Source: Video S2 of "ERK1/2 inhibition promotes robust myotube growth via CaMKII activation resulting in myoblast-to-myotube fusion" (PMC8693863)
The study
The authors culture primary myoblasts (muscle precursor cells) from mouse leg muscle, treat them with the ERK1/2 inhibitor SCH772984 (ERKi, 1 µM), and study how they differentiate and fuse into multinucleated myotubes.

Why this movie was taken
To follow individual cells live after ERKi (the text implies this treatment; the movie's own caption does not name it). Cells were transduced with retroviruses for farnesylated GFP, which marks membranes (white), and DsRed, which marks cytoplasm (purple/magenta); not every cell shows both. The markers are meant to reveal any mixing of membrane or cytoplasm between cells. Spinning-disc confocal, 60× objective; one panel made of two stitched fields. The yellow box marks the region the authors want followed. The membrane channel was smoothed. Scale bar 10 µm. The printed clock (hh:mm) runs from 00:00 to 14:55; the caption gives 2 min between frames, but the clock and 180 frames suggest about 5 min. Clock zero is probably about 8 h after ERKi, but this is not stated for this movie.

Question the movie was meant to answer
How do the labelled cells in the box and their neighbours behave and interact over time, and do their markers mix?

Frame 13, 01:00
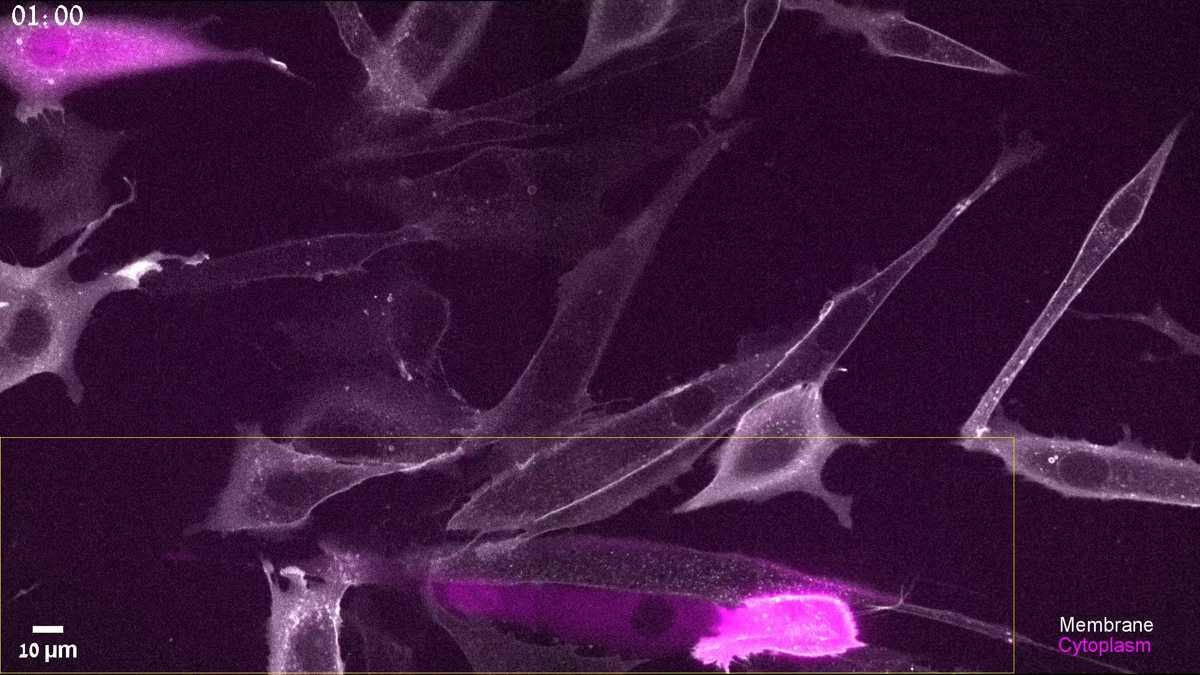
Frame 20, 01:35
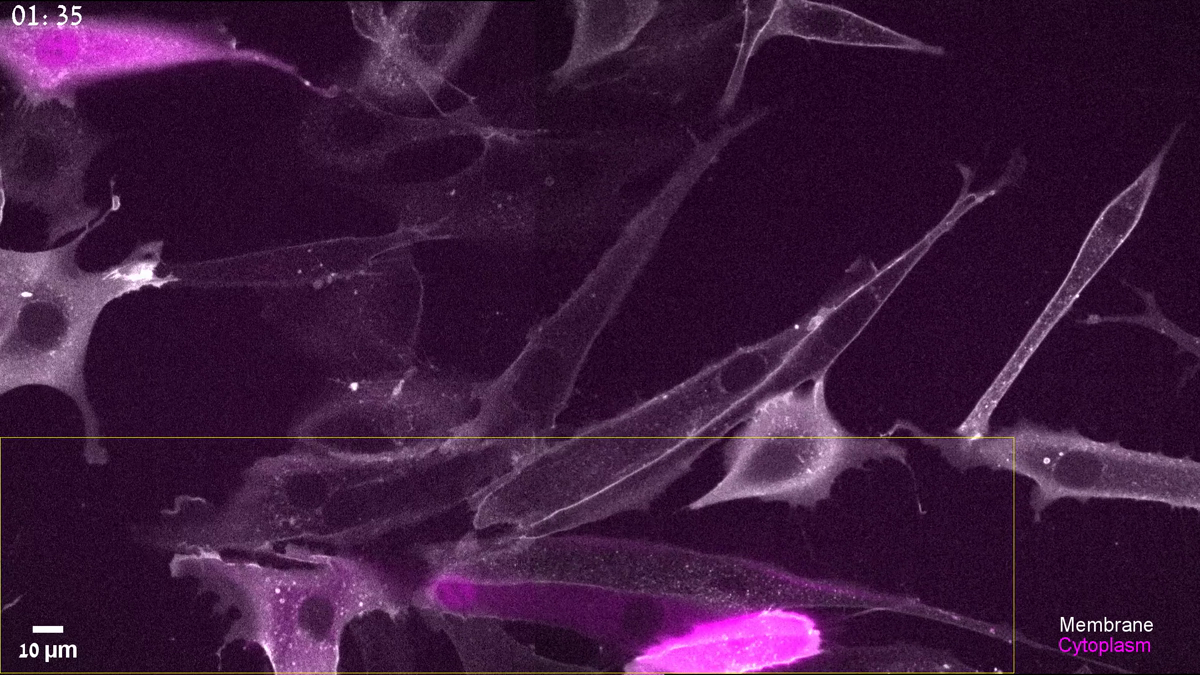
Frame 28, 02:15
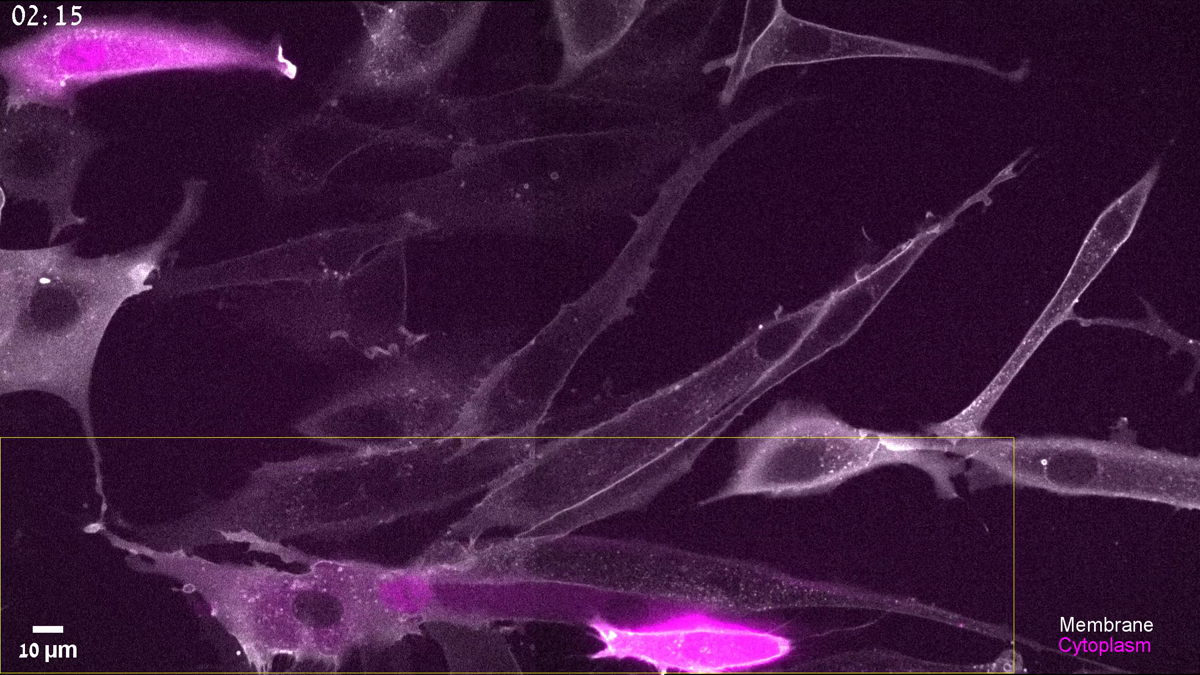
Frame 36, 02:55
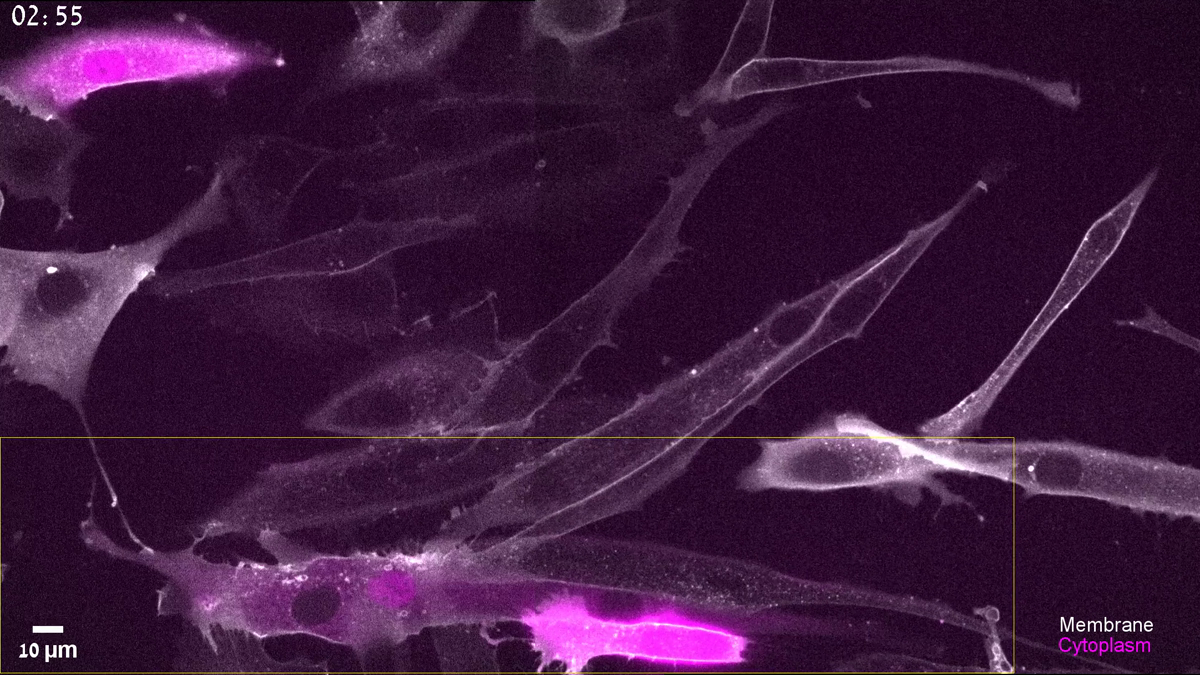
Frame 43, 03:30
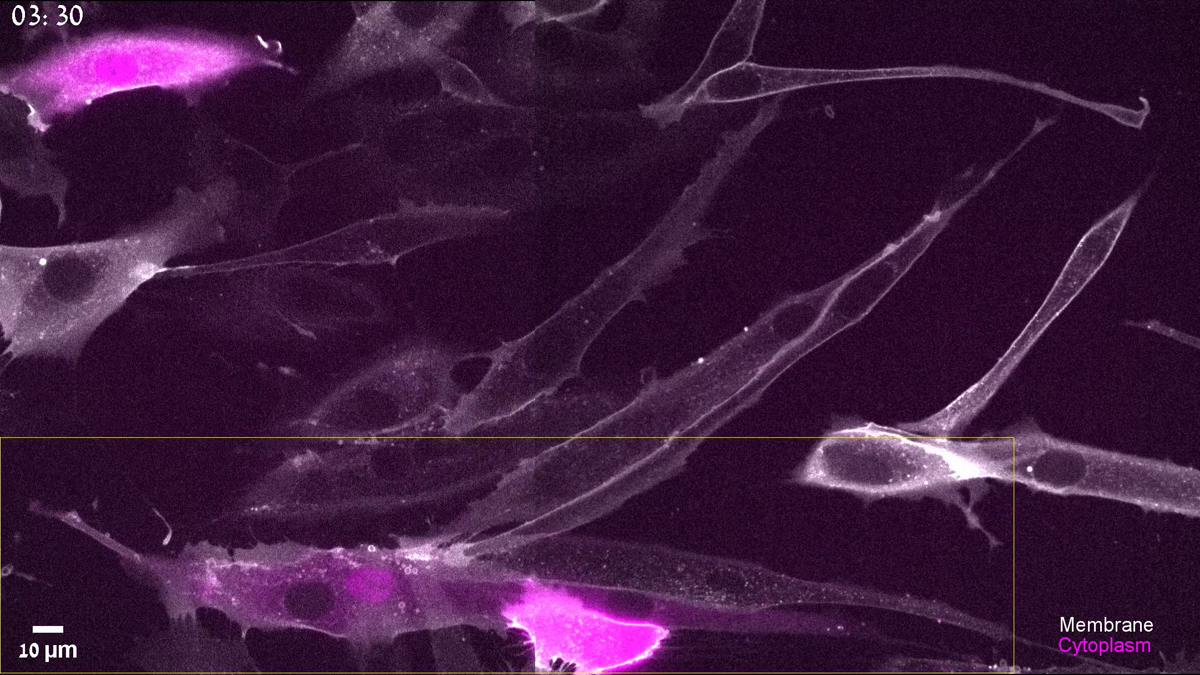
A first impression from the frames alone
One early fusion, a pause of nearly seven hours, then a burst of fusions all onto the same syncytium. DsRed shows the founding fusion at about 01:00-01:25 and no further DsRed entry until about 08:10. Two or three very probable or clear partners and one probable partner then join by 09:50, at different sites and apparently on both ends and the upper flank. Each joins the existing multinucleated cell, and no new labelled pair forms elsewhere. This suggests that the small syncytium passes from a founding phase into a fusion-hungry phase, and that mononucleated cells fuse with it more readily than with each other. A field-wide differentiation clock, positive feedback from each fusion (for example pore-triggered signalling such as calcium) or chance could each explain it. Only one syncytium is followed and GFP-only fusions are invisible.

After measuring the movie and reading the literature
Small muscle cell waits, then fuses in bursts
In the one movie examined, one muscle cell that already had two nuclei gained six more, four of them within 19 movie frames after an 85-frame wait; the printed clock runs about 2.5 times too long, so the wait was under three hours rather than seven, and the paper itself shows this cell as its example of growth.

What cannot be tested comes first. This is one tube in one movie. No other opened movie gives a second tube to score, fusions without a DsRed donor are hidden, and there is no calcium reporter. The cause of the timing, and any preference for the tube over other cells, are untested.

What is seen is solid. DsRed, a cytoplasmic dye, entered partner cells, and dark nuclei joined the tube: at frame 13 (GFP-rich cell), 99 (lower right), 103 (left), about 115 (lower left, the weakest) and 118 (upper flank). Between frames 14 and 98 no new partner turned magenta. One measurement is awkward: DsRed on one side of the bright nucleus fell slowly at frames 86-94, but no partner or nucleus appeared.

Three corrections matter. First, the early fusion was not the founding one: at frame 1 the cell already had a DsRed-filled and a DsRed-excluding nucleus. Second, the printed clock is wrong. Video S4, at 2 min per frame, shows the same fusion and matches the movie frame for frame. The pause was about 2 h 50 min, and the cluster about 38 min. Third, a sixth cell joined at about frame 170, after another gap. In all, 4 of 6 entries fall within 19 frames.

Does this show a fusion-hungry phase? It fits one, without proving it. Six random events would give both so long a gap and so tight a cluster in about 1% of cases, but the gap alone has P = 0.11 and the cluster alone 0.056, the test was chosen after seeing the data, and the field was picked to show growth. Partner arrival is a strong rival: the upper-flank cell reached the tube only at about frames 84-86 and the dim left cell is seen beside it from about 82. Yet the upper cell waited about 33 frames in contact, so contact alone is not enough.

The paper settles novelty. Figure 2B is this tube with numbered nuclei: two at time zero, a long interval between the third and fourth, a cluster up to the seventh, and an eighth. The text states that bi- and trinucleated cells form first and then expand rapidly. Figure S2 supports non-random growth in six experiments, although it counts nuclei only up to four and does not address waiting times. The reader's main inference is the authors' own conclusion. What is left is a timing detail of one tube, and a practical warning that times read from this movie's printed clock are about 2.5 times too long.

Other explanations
Rivals overlap; the percentages say how likely each is to contribute.
1. Chance spacing in one selected example (25%): for, P 0.01-0.11 depending on the statistic, field picked to show growth; against, the paper's simulations reject random and size-weighted fusion, but at population level only.
2. Arrival or contact limited (60%): for, E5's cell arrives about frames 84-86, E3's is seen beside the tube from about 82, E3 and E4 lie at the left edge; against, E5 still waited about 33 frames (66 min) in contact, and a pale neighbour and spindle cells stayed in contact without visibly fusing. Contact was judged by eye.
3. Field-wide maturation (40%): for, Fig 2A shows mononucleated cells declining; against, several neighbours did not join. Not separable in one tube.
4. Feedback from each fusion, such as calcium (10%): for, the paper's calcium rise before growth (Fig 2E, S5); against, no reporter here, and nearly 3 h is long for a direct pulse from E1 (inference).
5. Imaging artefact for the entries as a whole (under 3%): against, stepwise signal, partner nuclei, membrane loss, controls without a step. E4 alone is weaker, but Fig 2B marks it as nucleus 6.
6. Preference of mononucleated cells for the tube over each other: untested here.

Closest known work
PMC8693863 (source, opened): nearest; same tube, same events, same founder-then-expansion claim. Left as new: only the frame-level timing (85-frame wait, four entries in 19 frames, second gap) and the clock error, neither of them a new biological finding. PMC13594122 (opened, selected passages): primary myoblasts, fusions cluster in space near topological defects; spatial rather than temporal, and no single-tube waiting times in the passages read. PMC4256407 (search entry only, not opened): Drosophila founder and fusion-competent cells imaged live. Three searches found no waiting-time analysis of a single tube; this is a limited search.

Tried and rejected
- E1 as founding event: rejected, two nuclei at frame 1.
- Printed clock as time: rejected by matching to S4.
- No entries after frame 119: rejected, sixth at about frame 170.
- Late DsRed drop as an illumination change: rejected, background constant.
- Late drop as fusion with the GFP-rich mass at the left edge: not established; that mass changed gradually.
- Hidden fusion in the pause at frames 86-94: a fall right of the bright nucleus is present, but gradual, one-sided and without a partner; unlikely, not excluded.
- Counting fusions from cytoplasmic dilution alone: unreliable (background, thickness, bright neighbour).
- Mono-mono fusion in GFP-only cells: the right-hand pair kept a membrane between its cells where followed; no rate possible.
- First scan statistics: wrong clock and E6 missing; replaced by a check.

